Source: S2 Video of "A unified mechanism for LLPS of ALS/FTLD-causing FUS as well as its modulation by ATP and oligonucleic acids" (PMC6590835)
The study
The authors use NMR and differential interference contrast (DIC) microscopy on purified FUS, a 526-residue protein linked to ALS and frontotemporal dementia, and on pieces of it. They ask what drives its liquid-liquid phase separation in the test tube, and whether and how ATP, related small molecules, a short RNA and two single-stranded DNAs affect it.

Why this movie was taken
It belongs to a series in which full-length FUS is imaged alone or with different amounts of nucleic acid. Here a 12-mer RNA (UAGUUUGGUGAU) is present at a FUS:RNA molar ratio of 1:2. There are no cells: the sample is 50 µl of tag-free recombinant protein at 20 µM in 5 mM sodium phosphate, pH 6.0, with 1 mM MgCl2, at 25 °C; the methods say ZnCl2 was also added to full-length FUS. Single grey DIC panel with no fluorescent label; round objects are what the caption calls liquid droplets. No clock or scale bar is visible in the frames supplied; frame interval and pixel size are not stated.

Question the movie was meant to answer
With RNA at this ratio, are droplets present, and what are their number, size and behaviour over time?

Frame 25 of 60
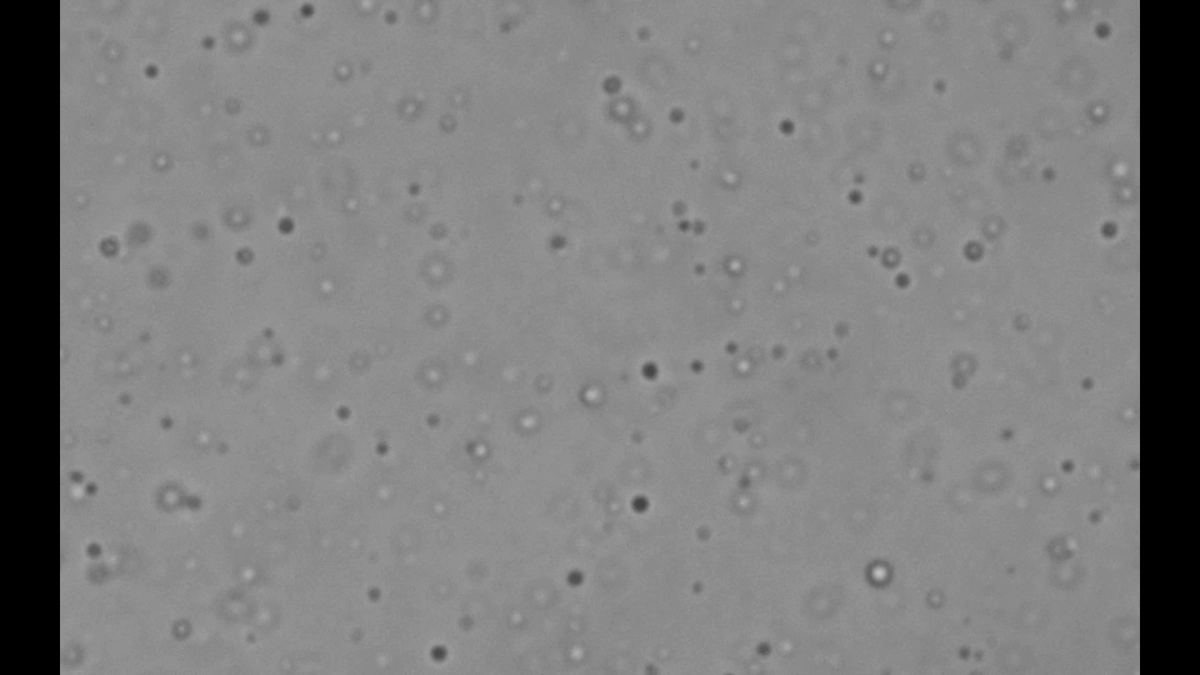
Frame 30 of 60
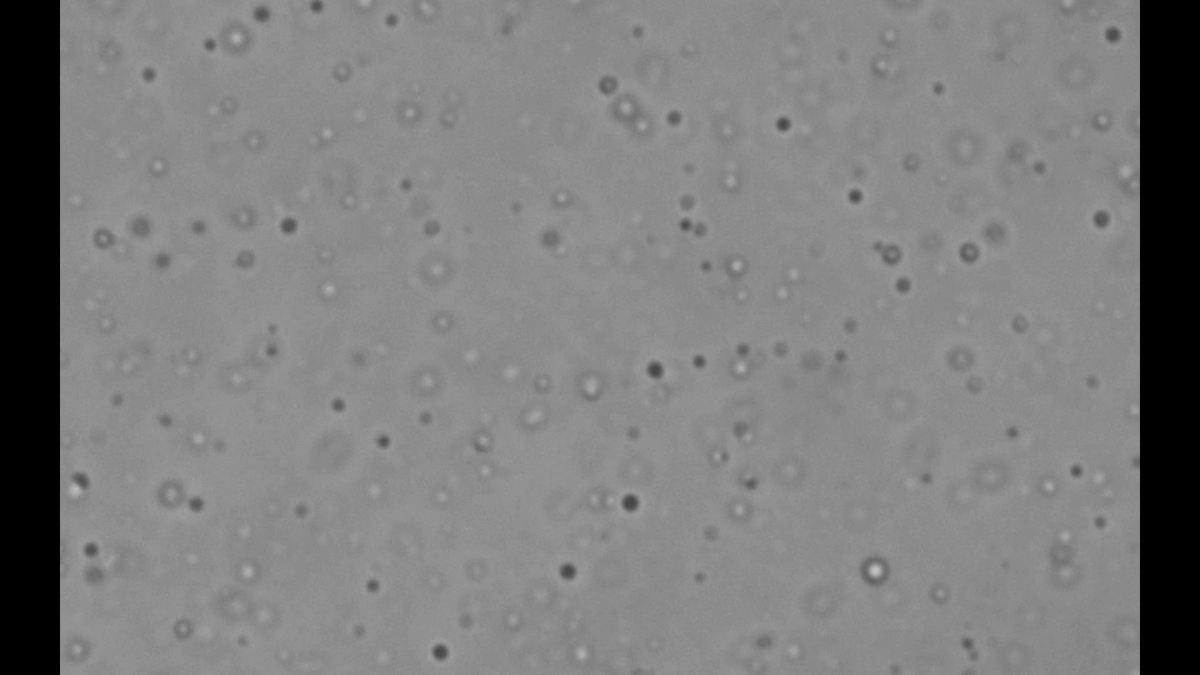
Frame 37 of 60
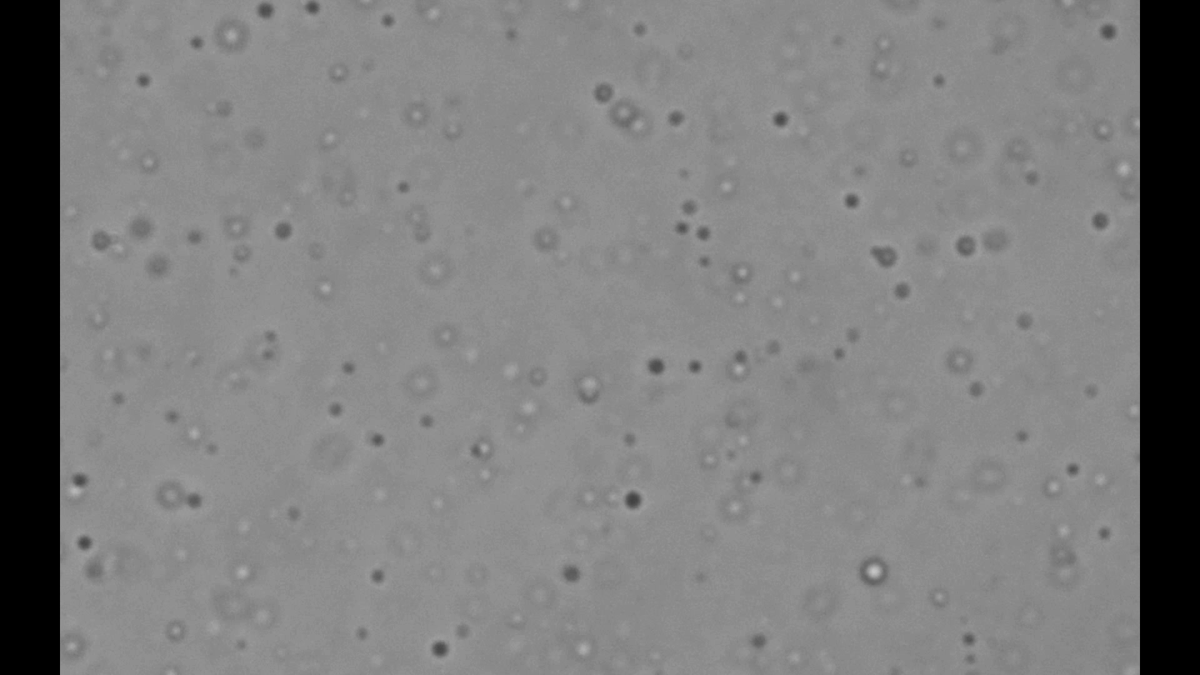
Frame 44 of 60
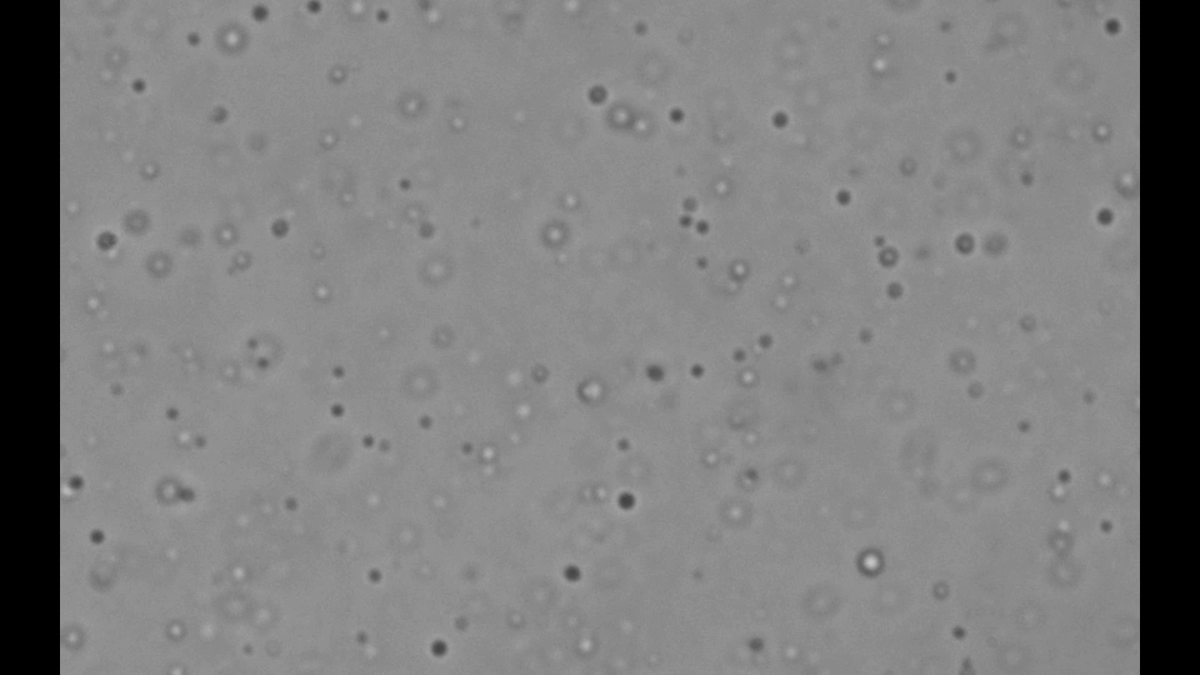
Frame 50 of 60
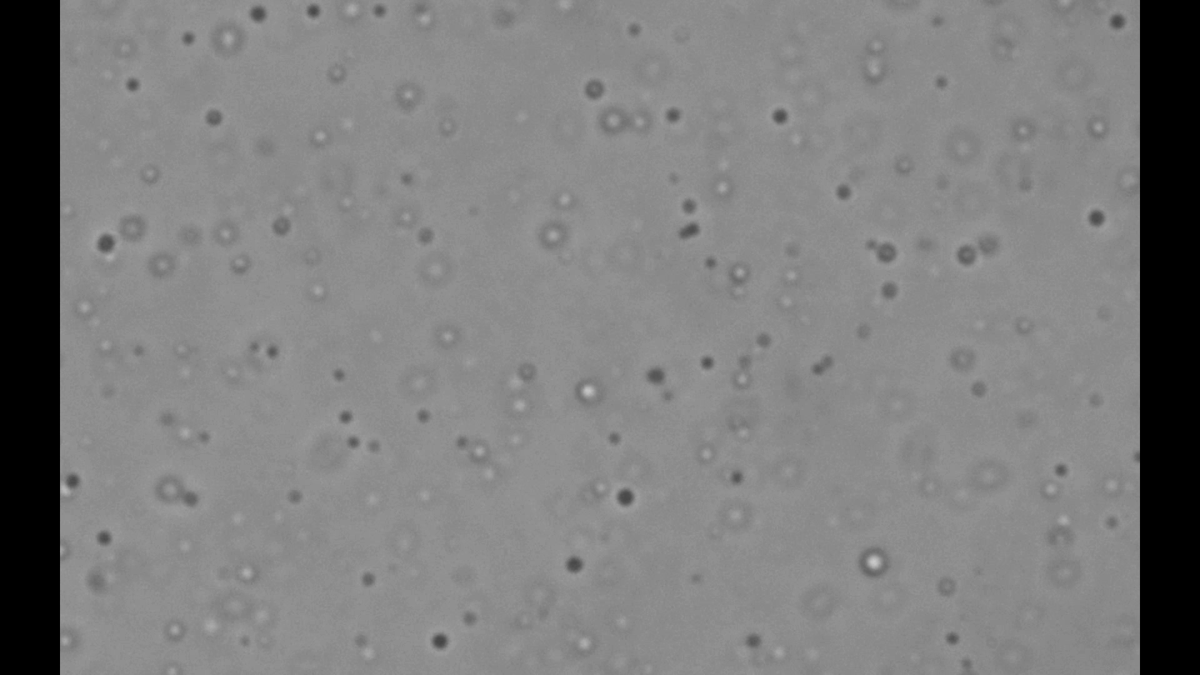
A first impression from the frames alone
One droplet pair meets, parts, stays close, and only later probably fuses. Frames show: these two discs form one elongated profile around frames 22-24, are distinct again at frame 25, stay side by side, are clearly apart by frames 36-41, close up at frames 44-49, become two-lobed at frames 50-54 and one compact, nearly round body by frames 56-60. If the first overlap was real contact, the same two droplets failed to merge once and then merged. That would suggest a barrier to coalescence that is crossed by chance (inference), such as a thin film or a charged RNA-rich surface, rather than surfaces that never fuse. The main alternative is that the first overlap was a difference in depth and the last profile is a doublet turned end-on.

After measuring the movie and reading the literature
Two droplets overlap twice; fusion remains undecided
In one pair of small FUS droplets, the two drift across each other, separate and overlap again, but the first overlap looks like a difference in depth and the movie ends too soon to tell whether they finally fused.

The first reader saw two FUS droplets meet, part and later become one body, and suggested a barrier to coalescence. The barrier needs two things: real contact at the first overlap, and real fusion at the end. Neither can be shown here, because there is no depth information and the movie stops at frame 60. This is one pair in one movie.

What is seen: the file holds 31 distinct images. The fitted centres come to 9.4 px apart at frame 23, return to 15-17 px, reach about 23 px by frames 34-40, and close again to about 10 px at frames 50-54. There was also an approach at frames 11-13.

At the first overlap the droplets differed in focus: B was broader, and A sharpened in the next image while B did not. They then moved apart with no lasting attachment. Passing at different depths is the simpler reading, though a tilted contact is not excluded.

The ending is ambiguous. Fusion is favoured by a body 1.24 times as wide as a single droplet, with about the summed darkness. In two of three late images (56 and 60) one large lobe holds most of the darkness, and laying the measured droplet profiles over each other fits frame 56 clearly worse than a single ellipse. Against a settled round droplet, the body is skewed in all three images, becomes more elongated from frame 56 to 58 before rounding, and prefers two lobes over one in three of three images, against none of 60 control measurements. Those controls come from only about ten droplets. So the asymmetry is real, but whether it is a second full-size droplet, a faint neighbour or a merger still relaxing is untested. I put unfused overlap at about 0.55, plain fusion at 0.38, and the barrier story at 0.06.

Other movies do not help: free FUS and RNA 1:10 have too few droplets, and six sampled crops of the two DNA movies showed no fusion. The paper's Fig 4C shows this pair as an uncommented doublet, its text warns that small droplets lie in several layers, and S1, S6 and S8 Figs hold only stills. The nearest opened paper reports arrested coalescence of cold-formed FUS LC droplets; charge as a brake on fusion is also in print. Nothing new is established.

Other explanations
1) Fusion at about f56, first overlap only a depth difference: about 0.38. For: x1.24 width, conserved darkness, dominant large lobe at f56 and f60, poor overlay at f56; a small third object or a body still relaxing could give the asymmetry. Against: aspect ratio rises before falling, lobe shared 63:37 at f58, skew in all three images.

2) Real contact at f21-24 without merging, then fusion, i.e. a barrier crossed by chance: about 0.06. It needs both steps. Against: focal mismatch at f23-25 and no attachment afterwards. Not excluded: a tilted contact would also show different focus.

3) Coding or splicing artefact: below 0.01. Frames are duplicated, but the two discs can be followed image by image.

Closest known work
Nearest opened: PMC8811844, FUS LC droplets formed in the cold show arrested coalescence. Same: FUS droplets that touch without merging. Different: LC fragment, thermal trapping, no RNA, clear assemblies.
PMC11053090 (opened): condensates carry surface charge, and higher zeta potential could resist fusion. Same proposed cause; no FUS-RNA pair event in the passages read.
PMC11788481 (opened): simulated sticker-spacer clusters that touch but stay unfused. A barrier idea, not this system.
PMC8514506 and PMC12291466 (abstracts only): fusion dynamics set by shear relaxation; holographic sizing of single condensates.
Left as new: nothing established. Only an untested single pair at FUS:RNA 1:2.

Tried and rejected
My first draft put fusion at 0.20. The brightness cap on the two-lobe fit had been reached, so I removed it and overlaid measured profiles; both results favour fusion at f56, and I raised it to 0.38.
Volume check alone: cannot separate fusion from overlap, since overlapping darkness also adds.
Two discs with fixed width fitted f56, f58 and f60 worse than an ellipse.
Control count: 60 measurements are about 10 droplets, not 60 independent ones.
Tracking for a contact base rate: 4 pairs under 13 px, but it merges close spots and missed this pair, so no rate is given.
A check returned nothing and was repeated as a check. One guessed paper id was not in the collection.

